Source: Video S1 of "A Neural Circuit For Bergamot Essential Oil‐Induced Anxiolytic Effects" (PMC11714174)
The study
The authors expose male mice to acute restraint stress (2 h confined in a ventilated tube), let some inhale 1% bergamot essential oil for 1 h, and study anxiety-like behaviour and the activity of neurons in olfactory and cingulate brain regions.

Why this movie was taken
It compares spontaneous activity of neurons in the anterior cingulate cortex (ACC) between treatments. In vivo two-photon imaging through a cranial window in head-restrained mice. The Cre-dependent calcium sensor GCaMP6f (green, brighter when calcium rises) was delivered by AAV into the ACC; from the caption this is the movie of glutamatergic neurons (CaMKIIα-Cre mice), although the label in the frames does not name the cell type. Three panels side by side: CON (unstressed control), ARS (acute restraint stress), ARS-BEO (stress, then bergamot oil). Scale bar 100 µm (the unit is garbled in the supplement). Frame interval and playback speed are not stated.

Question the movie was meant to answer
Does the spontaneous calcium activity of these ACC neurons differ between the three conditions, and if so how?

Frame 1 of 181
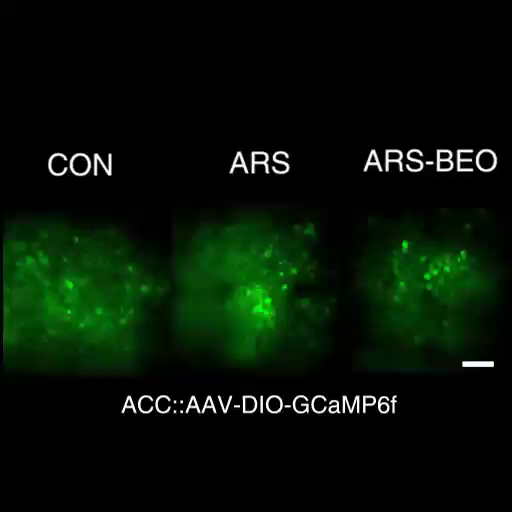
These are excitatory pyramidal neurons of the anterior cingulate cortex, a midline region that weighs threat, pain and emotional value, imaged in a living, head-restrained mouse. In CaMKIIα-Cre mice, Cre switches on the DIO construct, so GCaMP6f should be confined largely to these glutamatergic cells. When such a neuron fires, voltage-gated channels admit calcium, GCaMP6f binds it and brightens, and the signal fades over hundreds of milliseconds as calcium is pumped out. Local inhibitory interneurons normally keep this firing sparse. Other work links stress and anxiety to excessive ACC excitation; the experiment asks whether restraint shifts spontaneous firing and whether bergamot odour, presumably acting through olfactory pathways into the cingulate, shifts it back.

At this moment, all three fields contain labelled neurons. In CON, a few bright cell bodies lie scattered over a diffuse glow, probably dendrites, axons and out-of-focus cells. ARS has a tight, intense cluster within bright surrounding haze, and ARS-BEO a group of compact somata against a darker background. None of this yet ranks activity: a single frame cannot separate raised calcium from strong sensor expression or focal depth. Only cells that brighten and fade over time will reveal firing.

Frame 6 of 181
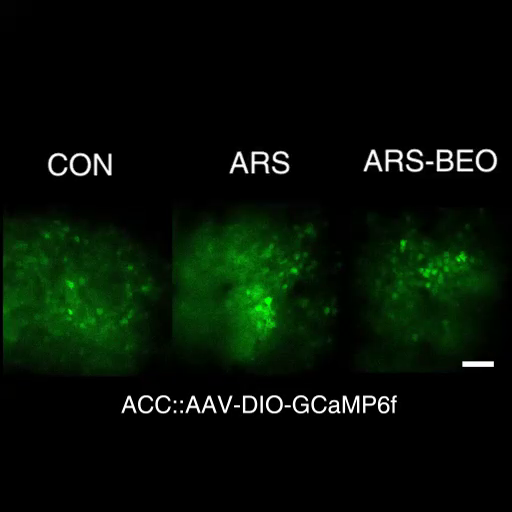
No pyramidal neuron shows a convincing firing event in any condition over this interval. The cells that stood out at the start still do: the pair near the centre of CON, the dense ARS cluster, and the ARS-BEO group with its separate bright cell. More somata become distinct in all three fields at once, but these are separate recordings, so shared neural activity cannot explain it; the video is sharpening after a blurred, compressed start. That also makes the first note's reading of diffuse glow in CON less secure.

A few cells at the outer end of the ARS-BEO group look brighter, but sharpening could account for that too. Steadily bright somata probably reflect abundant sensor or raised resting calcium rather than discrete spike bursts; in other GCaMP work, overfilled cells stay bright and respond poorly. Without a known frame interval, this short stretch cannot show that the neurons are silent, and it does not yet rank the treatments.

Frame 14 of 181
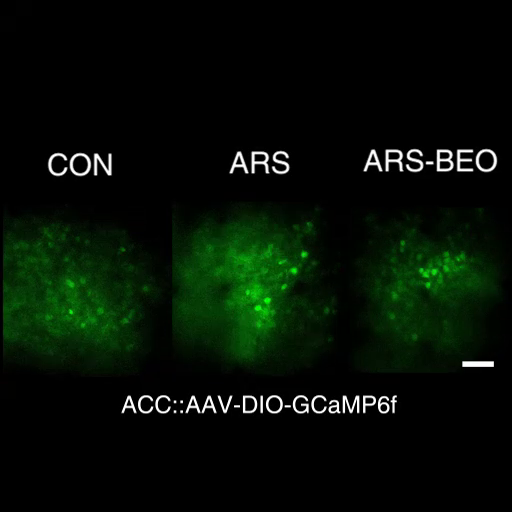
The stressed cortex now gives the clearest firing so far. In ARS, several neurons along the outer edge of the field, away from the dense cluster, brighten within a few frames. A narrow profile and a soma nearer the cluster rise first, the soma nearly doubling in one frame, and both are already fading as the outermost cell reaches its brightest. That stagger, while neighbours keep their outlines, suggests separate calcium transients, probably short spike bursts in neurons sharing excitatory input. The two brightest cluster cells stay lit while their neighbours and the haze dim.

Activity is not confined to stress. One peripheral CON neuron brightens. The upper cell of the central pair fades, but the whole CON field has dimmed by about a third since the start, so its fade need not be calcium clearance. In ARS-BEO, some inner cells of the group strengthen as its outer cells and the separate bright cell weaken. That dimming corrects the earlier reading of these cells as steadily bright: some were probably in decaying transients. ARS shows the most obvious coordinated episode, but one episode cannot establish a treatment effect.

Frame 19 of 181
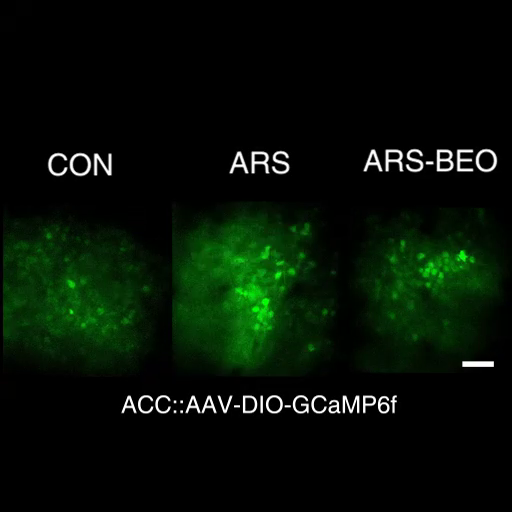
The stressed cortex brightens broadly as the first episode fades, but the brain moves at the same moment, so this cannot be read simply as recruitment. In ARS, the outermost neurons decline while one cell of the dense cluster brightens first and a thin process appears beside it. From frame 18, several cluster neighbours, a branched profile, somata nearer the outer edge and an isolated distant neuron then appear almost together, and the haze jumps within a frame or two. New outlines replacing old ones are what a shift in focal plane produces; in other head-fixed mice, axial shifts of several microns change fluorescence on their own (PMC7318612). Recurrent excitation or a shared input may add to the rise, since movement and arousal could also excite this cortex. The cluster cell that rose before the shift is the better candidate for firing.

Bergamot-treated cortex is not silent: in ARS-BEO, activity passes to the outer end of the group, where a few adjoining cells flare as the brightest inner cells weaken. CON neurons change least, with the peripheral cell fading and the central pair still lit. Baseline brightness and labelling differ between fields.

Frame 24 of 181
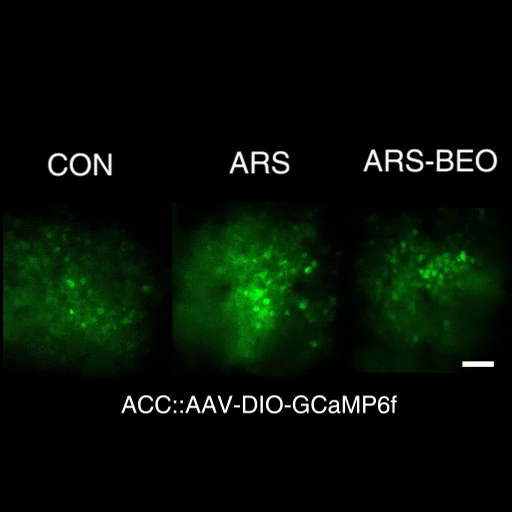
The stressed field drops back towards its earlier appearance, so much of the broad episode ends because the brain is returning, not only because calcium is cleared. In ARS, cells at the inner end of the dense cluster flare briefly, then dim. The thin process beside the cluster, probably a dendrite, brightens next and fades by the end. Within about one frame the haze then falls and the isolated distant neuron weakens sharply, which is faster and more uniform than separate cells emptying their calcium would be. The outermost cells of the first episode sink towards the haze, while two somata near the outer edge become brighter late, as most others decline; those two are probably new firing, or cells brought into focus.

A round dark gap, probably a vessel, also becomes distinct among the outer ARS cells and persists, so the return is incomplete. The core cluster cells stay bright throughout.

In ARS-BEO, the flare at the outer end of the group decays without an obvious new wave, and CON neurons barely change. ARS shows the greatest turnover, but movement accounts for a large part of it.

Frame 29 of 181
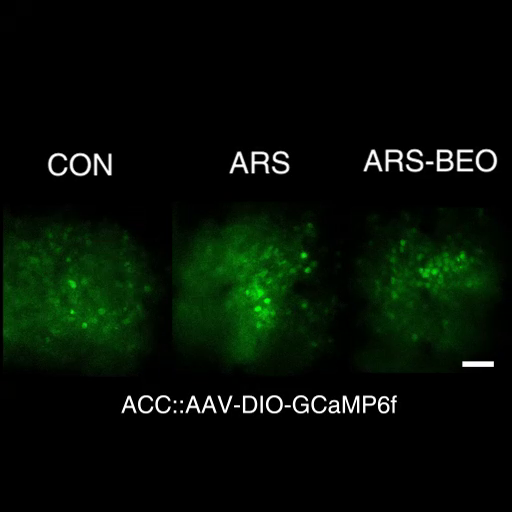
The stressed network is quietening as a whole while one pyramidal neuron starts its own calcium transient. In ARS, a soma at the outer edge, dim at the start, climbs steadily over several frames to become the brightest cell there, while its already-lit neighbour holds or slightly weakens. A rise confined to one cell is hard to explain by refocusing the whole field, so it is probably a spike burst. Meanwhile the neuron beyond the dark gap and the isolated distant one fade, and the cluster and haze dim. This fits calcium clearance after the broad episode, though the gap also looks larger, so a continuing focal shift may be hiding some cells. Two core somata remain bright.

In ARS-BEO, a cell apart from the main group strengthens modestly as the outer end keeps weakening. In CON, a neuron below the central pair brightens slightly. Single-cell activity therefore occurs in all three fields; what has set ARS apart so far is the broader recruitment, which is now subsiding.

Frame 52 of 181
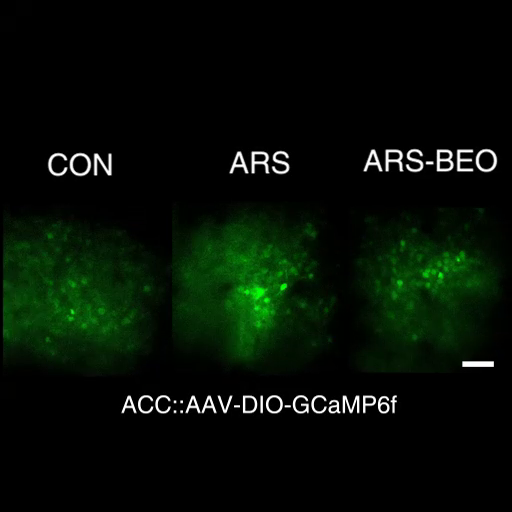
The stressed network now fires one neuron after another instead of brightening broadly. In ARS, the outer-edge soma from the last note fades, a neighbour just inward flares, then a cell deeper in the field, then two somata between the outer group and the cluster, the second becoming intensely bright. Each rises while most neighbours stay dim, which refocusing the field would not readily produce, so these are probably separate spike bursts. The end of the cluster nearest these somata flares, dims, then flares harder, suggesting repeated bursting in a locally connected group.

The two core cells fade partly by the end, so their earlier steadiness was probably prolonged activity as well as strong sensor expression.

CON neurons fire too: a peripheral soma flares and fades, and a neuron touching the lower central cell more than doubles its contrast and stays lit, as the upper central cell weakens. ARS-BEO neurons still take turns, with the outer end, a separate soma and then an inner cell brightening. The most intense single flares are in ARS, but relative to their own resting brightness ARS-BEO cells flare at least as often, so ARS stands out partly because it starts brighter.

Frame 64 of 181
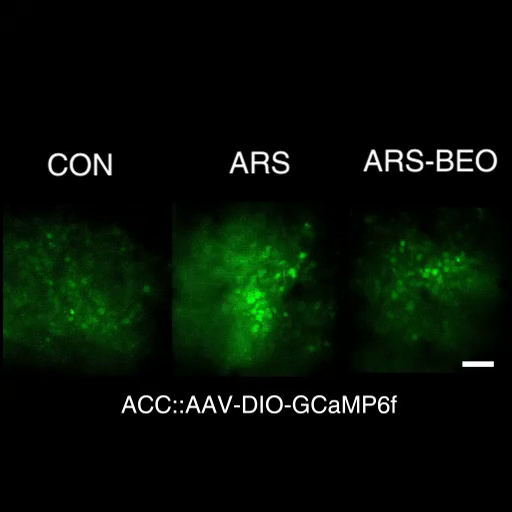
The stressed network keeps firing cell by cell, then the whole field brightens in a single step. In ARS, the intensely bright soma between cluster and outer group fades gradually, losing half its signal over several frames as calcium is cleared, while two outer neurons light up. A cell at the cluster's far end then flares, followed by a soma just inward of the outer pair. As that one decays, one of the outer pair strengthens again, suggesting repeated bursts. These rises happen while neighbouring outlines hold, so they are probably real firing.

At the end, many cluster cells, their neighbours towards the outer group and the surrounding haze brighten together within one frame, by about a quarter across the field. ARS outlines change at the same step while CON and ARS-BEO keep theirs, so the stressed brain probably shifted relative to the focal plane. Recurrent excitation or a shared input could add to it, but the jump alone does not show that.

In ARS-BEO, a neuron apart from the group flares and fades, and cells within the group take turns without a comparable step. CON neurons only flicker sparsely around a persistently lit central cell.

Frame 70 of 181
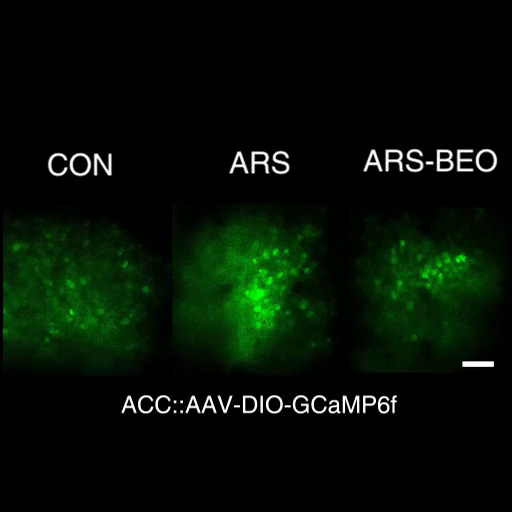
Neurons in two fields now brighten as groups, but only the bergamot-treated group does so in a field that holds still. In ARS-BEO, several adjoining cells strengthen over a few frames, ending brightest at the outer end, with little gain in surrounding haze and no change in outlines. This is the clearest joint recruitment so far, probably through local recurrent excitation or a shared input, so grouped firing is not unique to stress.

In ARS, the core cells keep brightening after the jump until they merge into one nearly saturated patch, with fine processes, probably dendrites, briefly visible around it; the patch then shrinks slightly. A rise that outlasts the jump leaves room for real excitation of the core. However, the outlines change again midway: the bright outer pair fades as a row of somata beyond the cluster lights up, and a few cells past the dark gap appear last. Such exchanges between neighbouring groups fit another focal shift at least as well as firing moving across the network.

In CON, scattered outer somata brighten singly. Some cells across the fields show dim centres, consistent with nucleus-excluded GCaMP6f and against widespread sensor overfilling.

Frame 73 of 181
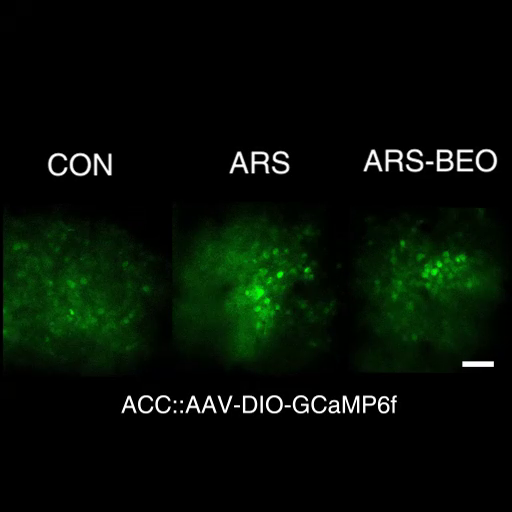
The stressed network's episode is contracting: most of its neurons quieten while a few pyramidal cells begin new transients. In ARS, the haze and much of the cluster dim within about a frame, as the soma between cluster and outer group, a cell beside the core and an outer-edge neuron brighten. The first keeps intensifying and stays bright to the end, consistent with a fresh spike burst, while the core remains lit but shrinks slightly. Rises beside falling neighbours fit selective firing during calcium clearance elsewhere.

The cells past the dark gap fade at once, just as fainter profiles appear farther out, so their late appearance in the last note was more likely a focal shift than recruitment; that shift may also explain some of the haze loss.

In ARS-BEO, activity passes back from the outer end of the group to inner somata, still locally. CON neurons mostly weaken, notably two near the outer edge, with the central cell persistently lit.

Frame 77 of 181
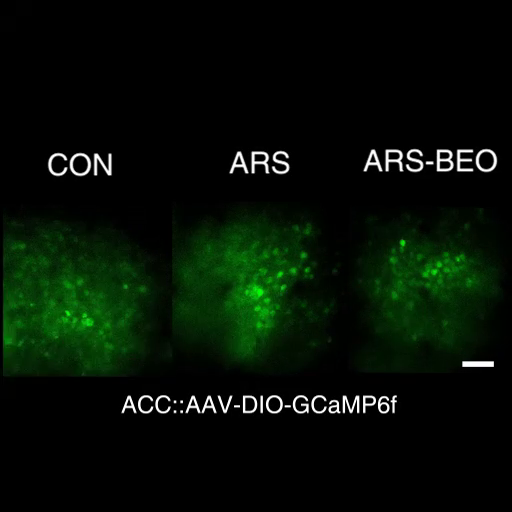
The unstressed field now brightens as a group, but mainly because the brain shifts relative to the focal plane. In CON, a cell touching the persistently lit central one brightens first; about a frame later several neighbours appear bright together, along with a separate outer soma, and they stay bright to the end. At that same step the haze rises across the field, new outlines appear, two outer cells disappear and the upper central pair dims. Firing in one cell can look like the first of these events, but only a change of depth readily explains all the others at once. The size of the step is similar to the jump that opened the last ARS episode, so such steps are not peculiar to stress and do not by themselves report network excitation.

In ARS, firing disperses: the core and the soma between cluster and outer group weaken while a few cells towards the outer edge strengthen, consistent with calcium clearance in one subset as another fires. In ARS-BEO, the group dims while one neuron apart from it climbs steadily to become the brightest cell, probably a spike burst. Over this stretch, ARS no longer stands out for new recruitment.

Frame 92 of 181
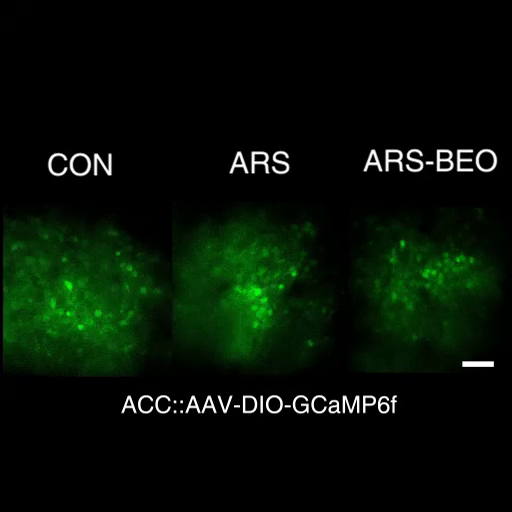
The clearest firing now comes from one stressed neuron that bursts twice while its neighbours stay dim. In ARS, a soma between cluster and outer group, probably the one that became intensely bright in the earlier cell-by-cell bursts, more than doubles within about two frames, loses half of that rise over some six frames, then flares again about ten frames after its first rise. A fast rise with a slow fall in a field that holds still is what spikes followed by calcium clearance should produce.

At the last frame the ARS outlines change: outer cells vanish, the isolated distant neuron returns and the core and adjoining cells jump in brightness. The brain has probably moved to another depth, so renewed shared excitation is possible but not shown.

CON alternates between two sets of pyramidal neurons for the same reason. The persistently lit central cell and its neighbours vanish just as one of the upper central pair and other somata appear; the first set returns, and the second replaces it again. One peripheral CON neuron flashes while its surroundings hold, so it probably did fire.

In ARS-BEO, the separate neuron's transient decays as activity passes from inner somata to the group's outer end; that neuron later partly rebrightens.

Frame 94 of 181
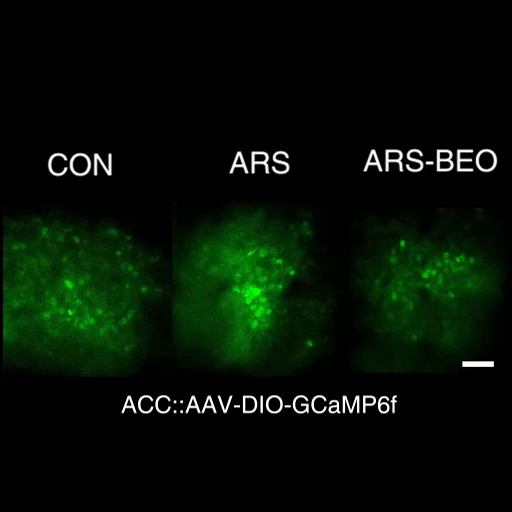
The stressed brain has settled at a different depth, and its cluster keeps brightening there. In ARS, a short oblique process, probably a dendrite, appears beyond the cluster in the same frame as new outlines among the outer cells, with the isolated distant neuron still in view, while some outer-edge cells dim. That exchange is probably the focal shift completing itself, so these profiles need not have fired. The core cells, however, brighten over both frames until their outlines merge, more cluster somata fill in, and neurons between the cluster and the outer group strengthen as the surrounding haze rises. The part of this rise that follows the main jump could be calcium entering somata and neurites during shared or recurrent excitation, but continued drift towards the depth of the cluster would look much the same.

In CON, several bright somata around the centre fade as others appear farther out, another mixed exchange that could be movement rather than calcium clearance and new firing. ARS-BEO neurons change little: the separate neuron stays lit and the group weakens slightly, with no comparable change.

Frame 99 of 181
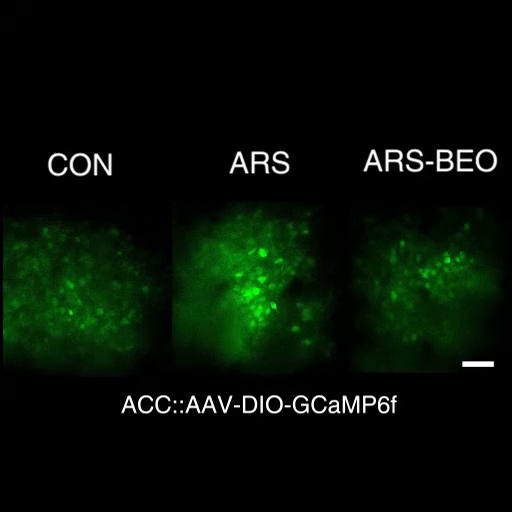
The stressed network's broad episode is breaking into new firing by individual pyramidal neurons. In ARS, a soma beside the oblique process flares first and stays bright, then two somata between it and the core strengthen while the core shrinks slightly. Only at the end does a cell on the cluster's edge flare abruptly. These staggered rises among neighbours that hold or fade fit separate spike bursts, perhaps triggered by recurrent excitation left over from the wave. Several profiles on the far side of the dark area next to the cluster appear together late, as the isolated distant cell weakens, so a focal shift probably explains those better than recruitment.

Bergamot-treated neurons again fire locally: in ARS-BEO, a cell near the group's outer end flares and stays lit, a distant soma emerges, and the separate neuron fades. In CON, the upper central cell and many others decline gradually without an exchange of cell sets, which fits calcium clearance better than the earlier jumps did, though slow drift remains possible. The small central neuron stays lit.

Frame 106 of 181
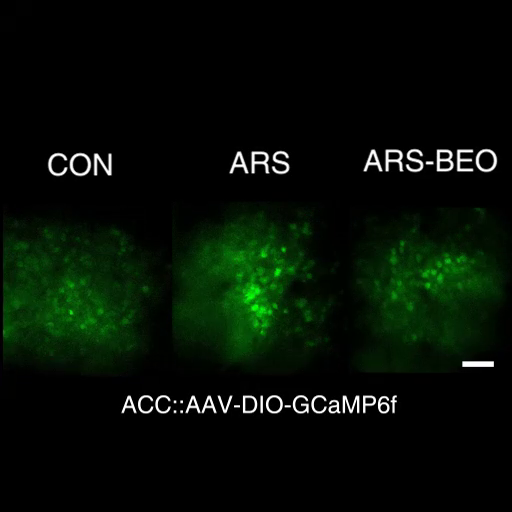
The stressed network hands its firing to another part of the cluster and then slowly quietens. In ARS, the soma beside the oblique process and the cell that flared on the cluster's edge both fade, consistent with calcium clearance after spike bursts. As they fall, neurons at the cluster's far end strengthen over about two frames until they nearly merge, with fine processes, probably dendrites, briefly visible among them. A soma between the cluster and the outer group then brightens and stays lit, while the core and far end weaken gradually. Opposite changes in close neighbours favour selective, locally driven excitation. However, a new soma appears further out and cells past the dark gap are exchanged around the same time, so a focal shift probably contributes.

Bergamot-treated neurons show another local handover: inner cells of the ARS-BEO group brighten as the outer-end cell fades, and then the group dims slightly. In CON, several small somata around the centre become more distinct, without a strong flare. The turnover is still most intense in ARS.

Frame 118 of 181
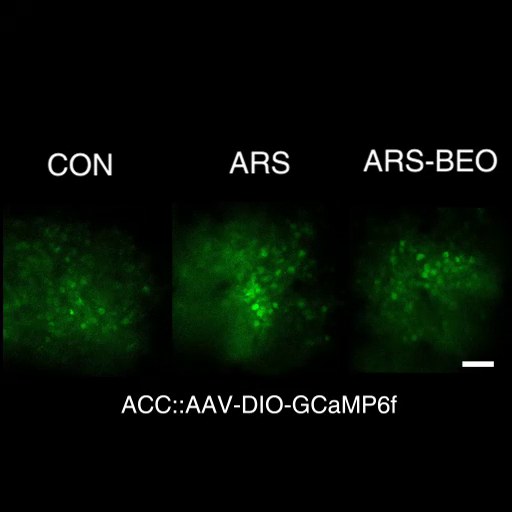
The stressed network keeps quietening overall while individual pyramidal neurons still fire. In ARS, a neuron on the cluster's edge flares within a frame or two together with a short tapering process, probably its proximal dendrite, then fades gradually. It sits where the edge cell flared and faded earlier, so it is probably the same neuron bursting again. Soma and process brightening together, while most neighbours hold their outlines, fit a spike burst that admits calcium into both. Haze beside the cluster briefly rises at the same time, so neighbouring neurites may have been active. As this signal falls, an outer-edge soma emerges, peaks and weakens. The soma between cluster and outer group and much of the core decline, consistent with calcium clearance, while one cell next to the core stays intense.

Bergamot-treated neurons fire in turn: in ARS-BEO, a cell apart from the group flares first, then inner cells of the group; others with dim centres stand out by the end. CON neurons show no strong flare, only a thin process emerging beside the central cell. The CON haze sinks by roughly a tenth or more over this stretch, while the other two fields end close to where they began.

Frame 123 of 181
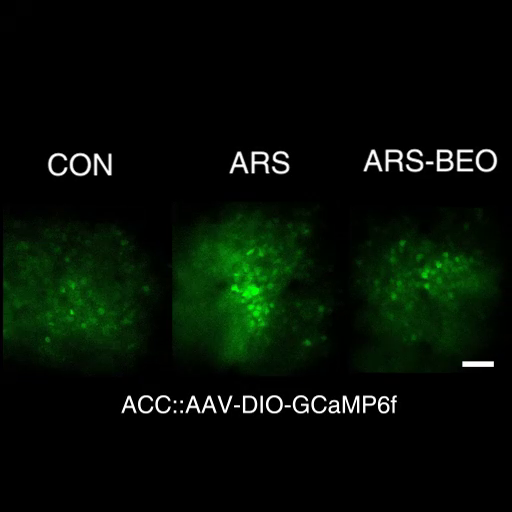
The stressed field brightens broadly again as the brain shifts, which makes this the weakest of its episodes as evidence of firing. In ARS, the cluster is still fading when its core cells jump within about a frame and merge into one intense patch as the surrounding haze rises. The oblique process and the isolated distant neuron return in that same frame, just as many outer cells fade. Much the same exchange accompanied the previous broad episode, so the brain probably moves back to a similar depth each time, and this depth happens to include more of the cluster. The patch then holds nearly level rather than peaking and decaying, as a stay at a new depth would predict and a single calcium wave would not.

A cell on the cluster's inner edge, beside a dark area, brightens over the next two frames while its neighbours hold. Coming after the shift, it is probably a spike burst.

ARS-BEO neurons show only a modest local handover towards inner cells. In CON, many somata dim as a few outer ones emerge, one near the edge of the field more clearly than the rest.

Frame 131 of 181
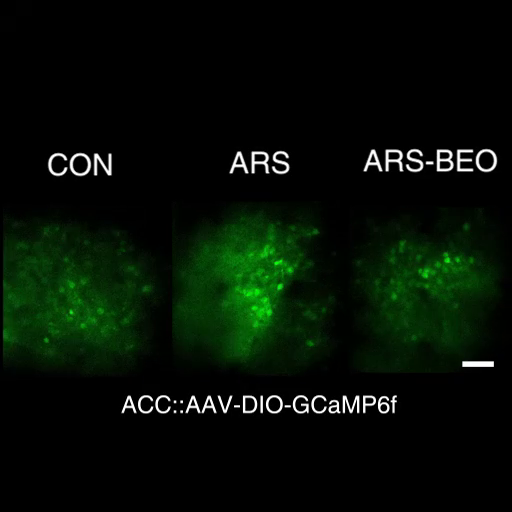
The stressed network's cluster patch dims while pyramidal neurons between it and the outer group begin new transients. In ARS, the merged patch holds, then shrinks and dims, partly through calcium clearance and partly because the brain is moving again: the oblique process fades as outer-edge profiles return, and the isolated distant neuron shifts slightly sideways. Thin processes, probably dendrites, then appear among the cells near the dark gap; two somata there flare within about two frames, and another on the gap's edge follows as they stay lit. Near the patch, a cluster-edge cell and a fine curved process brighten together, then weaken, which fits a brief spike burst.

The isolated neuron stays visible, so this is not a simple reversal of the earlier exchange. The gap-edge soma lies where a neuron burst repeatedly before and again more than doubles within about two frames, so that flare at least is probably firing.

Bergamot-treated neurons pass activity from dimming inner cells to several at the group's outer end, with one inner cell still bright. In CON, a small soma near the edge of the field flares and fades while the central cell stays lit, so unstressed neurons also fire singly here.

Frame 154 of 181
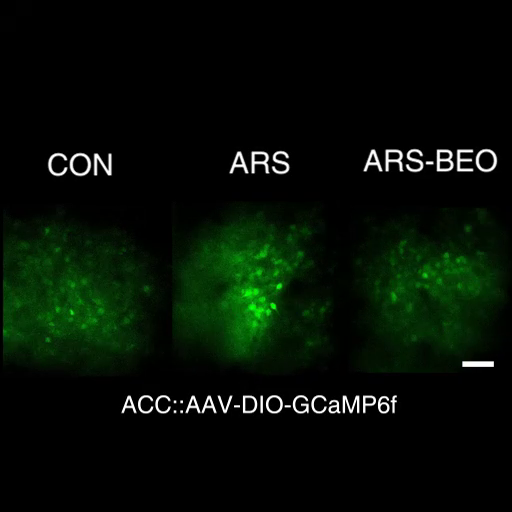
The stressed network brightens broadly once more, then narrows to a few pyramidal neurons, while its brain moves from frame to frame. In ARS, the somata around the dark gap fade first. The cluster's core and far end then brighten over several frames, and somata between them and the outer group join in. The core stays high for several frames before dimming, which suits recurrent excitation or shared input followed by calcium clearance, but outlines shift repeatedly during the rise, so its breadth is uncertain.

A cluster-edge neuron appears bright with its tapering process, probably a proximal dendrite, weakens and strengthens several times. It is probably the cell that fired the same way earlier; some of these quick changes may be movement across the focal plane. The gap-edge soma from the last note brightens weakly, then nearly doubles in one frame near the end, a more convincing burst.

In ARS-BEO, one cell apart from the group flares, then inner cells and other separate neurons brighten together midway. They subside just as their outlines jump sideways, so movement helps end that episode. In CON, a soma near the persistently lit central cell flares for several frames, and other changes are small and scattered.

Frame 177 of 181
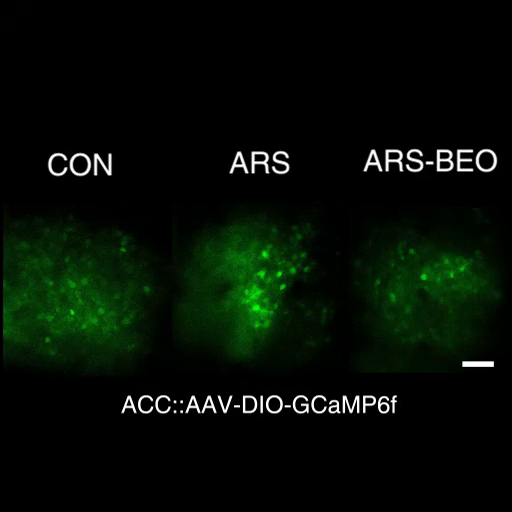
The stressed cortex brightens broadly twice, with a clear lull between, and single neurons fire in and out of these episodes. In ARS, the cluster core and the somata towards the outer group brighten together, then fade over several frames as calcium is cleared, leaving one process, probably a dendrite, at the cluster's far end. During the lull one angular soma outside the core strengthens while the core stays dim, probably a spike burst. The cluster-edge neuron then flashes for a single frame as other profiles change with it and the outlines move back at once, so that flash is better explained by movement than by a burst. The core, far end, a row of outward somata and the haze brighten next, and the gap-edge soma more than doubles as they peak; it is still bright as this episode subsides.

In ARS-BEO, the group dims and its cells lose definition, probably partly through slow drift in depth. One inner cell relights, and adjoining cells towards the outer end then appear with a fine process, but in one step that changes outlines too. In CON, a peripheral soma flares strongly early on and a small outer pair emerges later.

